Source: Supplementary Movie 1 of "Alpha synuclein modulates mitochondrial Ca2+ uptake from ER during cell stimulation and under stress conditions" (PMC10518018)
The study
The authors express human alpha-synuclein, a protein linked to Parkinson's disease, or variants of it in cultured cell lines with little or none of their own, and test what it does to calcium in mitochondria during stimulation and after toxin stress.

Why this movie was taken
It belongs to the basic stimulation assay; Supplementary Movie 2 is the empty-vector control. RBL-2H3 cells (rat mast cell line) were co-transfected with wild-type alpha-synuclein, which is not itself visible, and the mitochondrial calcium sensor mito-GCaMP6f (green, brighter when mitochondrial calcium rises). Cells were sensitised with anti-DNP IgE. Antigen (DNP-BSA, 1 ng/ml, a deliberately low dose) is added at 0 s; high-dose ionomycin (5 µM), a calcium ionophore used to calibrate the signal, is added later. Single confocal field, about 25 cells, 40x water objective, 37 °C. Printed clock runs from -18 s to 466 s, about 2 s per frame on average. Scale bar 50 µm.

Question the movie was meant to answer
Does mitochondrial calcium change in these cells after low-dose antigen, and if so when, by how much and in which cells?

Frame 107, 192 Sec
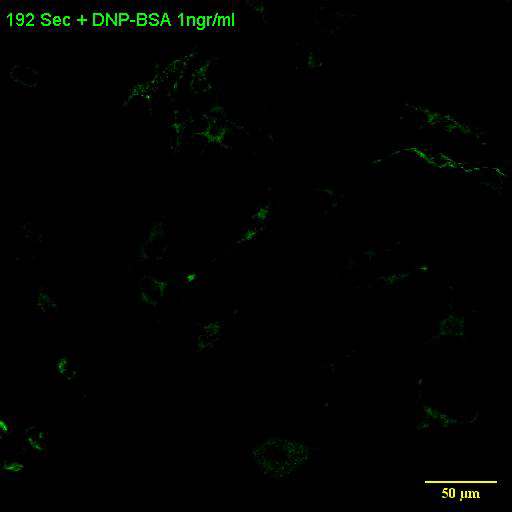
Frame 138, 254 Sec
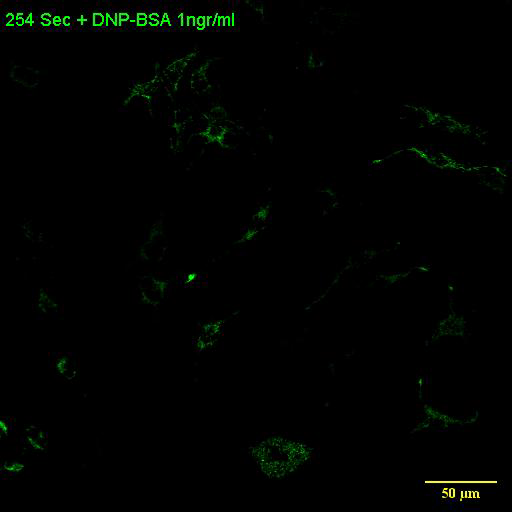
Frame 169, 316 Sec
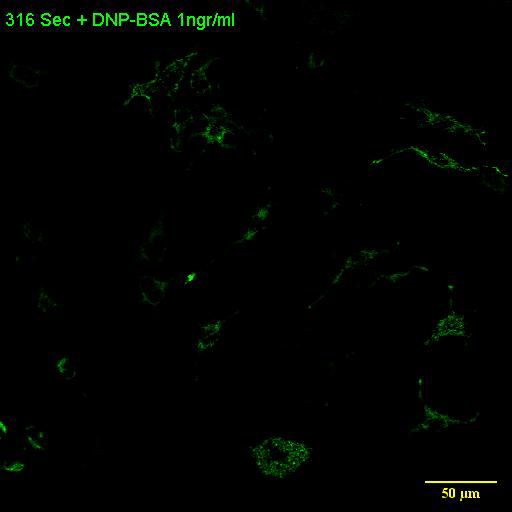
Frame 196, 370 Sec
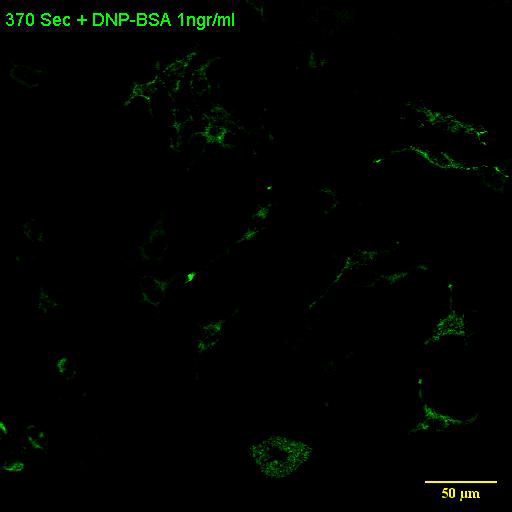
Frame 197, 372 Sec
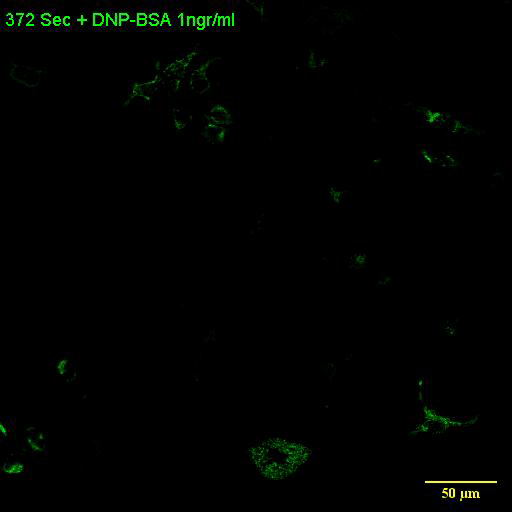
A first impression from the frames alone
Mitochondria at process tips brighten as separate hot spots, often before or without the cell body. Seen: a bright spot appears at the end of the thin cell's process by 188 s and persists while its body changes little. The lower spindle cell's tip sharpens by about 216 s. Tips above the triangular and branched cells are clear by about 242 s, before the triangular cell's main body step (264-268 s) and the branched cell's body step (244-248 s). The central elongated cell's lower ending steps by about half at 246-248 s and its upper tip appears by about 320 s, while its body barely rises until ionomycin. The notes treated most of these singly as focus changes, but the repeat in about five cells, at different times and after antigen only, suggests a common behaviour. Established: thin processes have a high surface-to-volume ratio, and mitochondria near entry sites can see high local calcium. Inference: weak FcεRI signalling may first load a distal mitochondrial pool through local store-operated entry, with the body following only if threshold is passed. Mitochondria moving into the tips, or tips rising into the optical slice, would look the same.

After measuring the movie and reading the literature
Some process tips load mitochondrial calcium before bodies
In eight weakly stimulated mast cells with processes in this movie, mitochondrial signal at a process end jumped up before the cell body, and in two of them the body did not follow until a calcium ionophore was added, but a second movie shows this only in some cells.

Two tests this claim needs could not be run: a calcium-insensitive marker or z-stack to exclude focus, and a vehicle movie to show antigen is required. What follows is what the pixels show.

In mast cells given barely enough antigen, mitochondria in the ends of thin processes can brighten before those in the body. In Movie 1 this holds for 8 of 8 process-bearing cells I measured (7 without one weak case), of about 25 in the field; the tips were chosen because they brighten. The thin cell's tip jumps at 178 s, its body from 284 s; the triangular cell's tip at 224 s, its body at 266 s. In 2 of the 8, the lower spindle and the central cell, the body stays flat until ionomycin. The first reader's observation stands, with several onsets 10-18 s earlier than stated.

Five of eight events rise within a single frame, three take two. The faint structures were already in place and most patterns are preserved, though the upper spindle end changes footprint and the thin tip shifts about 3 pixels. Tip filling, relative to ionomycin, exceeds body filling in 10 of 11 tips; one branched tip is equal. I infer a calcium rise, about 75% likely, with focus as the main rival. Three cells stepping together at 222-224 s is an unexplained coincidence.

Movie 2 narrows the claim. Tips lead in 2 of 5 cells traced by eye; in the other three, body and process rise together or the body leads. Automatic outlines there give 3 far-first, 6 core-first or core-only and 1 tied of 10; in Movie 1, 5 far-first (at least two merged), 3 tied and 1 core-first of 9. So this is a behaviour of some cells, not a rule.

Local store-operated entry is untested. The paper favours the ER as source, and Supplementary Fig. 3 shows antigen-stimulated uptake in calcium-free buffer, so local ER release is at least as good.

A caution: Movie 1's trace matches Fig. 2c, printed control, and Movie 2's matches Fig. 2b, printed wild-type synuclein; the supplement says the reverse. Files or labels are probably swapped. Tip-first cells occur in both movies.

The figures showing this experiment, Fig. 2 and Supplementary Fig. 3, give whole-cell values only. The nearest paper I opened, PMC4133723, concerns cytosolic oscillations in these cells. Cohen et al. 2009 on mast cell calcium waves could not be opened; from memory, waves start at protrusion tips. What may be new is the mitochondrial, stepwise, sometimes tip-confined form.

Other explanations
1. Focus or tips rising into the slice, about 0.15. Against: steps at different times in different cells, flat bodies nearby, no return. For: single slice; the upper spindle end changes footprint (half-maximum area 26 to 13 px, pattern correlation 0.83) and the thin tip centroid moves about 3 px; the central upper tip drifts up before its step.
2. Mitochondria moving in, about 0.07. Against: the structures were faintly present before and rise in 2-4 s with no approaching object.
3. Field-wide event, about 0.03. For: three cells step at 222-224 s, when neighbouring patches rise by a median 1.15-1.21 (95th percentile 2.11). Against: most of the field is flat and other steps are spread in time.
4. Selection: tips were picked because they brighten, and dim compact tips give large fold changes. For: automatic Movie 2 outlines do not favour tips (3 far-first, 6 core-first or core-only of 10). Against: tip filling exceeds body filling in 16 of 19 tips across both movies, although these too were placed by eye. This rival removes any general rule but not the individual cells.
5. Antigen-independent activity: cannot be excluded.
6. Store-operated entry as main source: untested, about 0.25.

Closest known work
Nearest paper opened: PMC4133723 (by keyword), antigen-evoked cytosolic calcium oscillations in RBL cells. Same: cell line, receptor, microscope type. Differs: cytosolic sensor, 0.2 µg/ml antigen; no passage on protrusions or mitochondria found. Left as new relative to it: separate tip and body timing in the mitochondrial signal.
PMC7596649 (opened by keyword): review; mitochondria move to exocytosis sites in stimulated mast cells and regulate cytosolic calcium; no tip-first uptake found.
Nearest in title, not readable: Cohen et al. 2009, 'Ca2+ waves initiate antigen-stimulated Ca2+ responses in mast cells' (PMC3037335; not in the open collection; citation seen). From memory only: waves often start at tips of extended protrusions. If so, the place is known and only the mitochondrial, stepwise, sometimes tip-confined form is left. PMC3346949: not available.
Openings only: PMC6700175, PMC9646835, local IP3-receptor-to-mitochondria transfer; PMC6060099, spatially restricted store-operated signals.

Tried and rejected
- General rule 'tips first': rejected; in Movie 2, 6 of 10 outlines are core-first or core-only.
- Global event: step histogram and map do not support it, apart from the coincidence at 222-224 s.
- Movement or focus: footprint test does not favour either, with the upper spindle end as the weakest case.
- Alpha-synuclein specificity: rejected, seen in both movies.
- Automatic core/far timing: some outlines merge neighbours, so no statistic was drawn, but its counts are reported.
- Post-ionomycin frames in Movie 2 needed a (22,16) px shift, applied in a check.
- Ten searches returned no tip-first mitochondrial uptake in mast cells; the most relevant paper could not be opened.

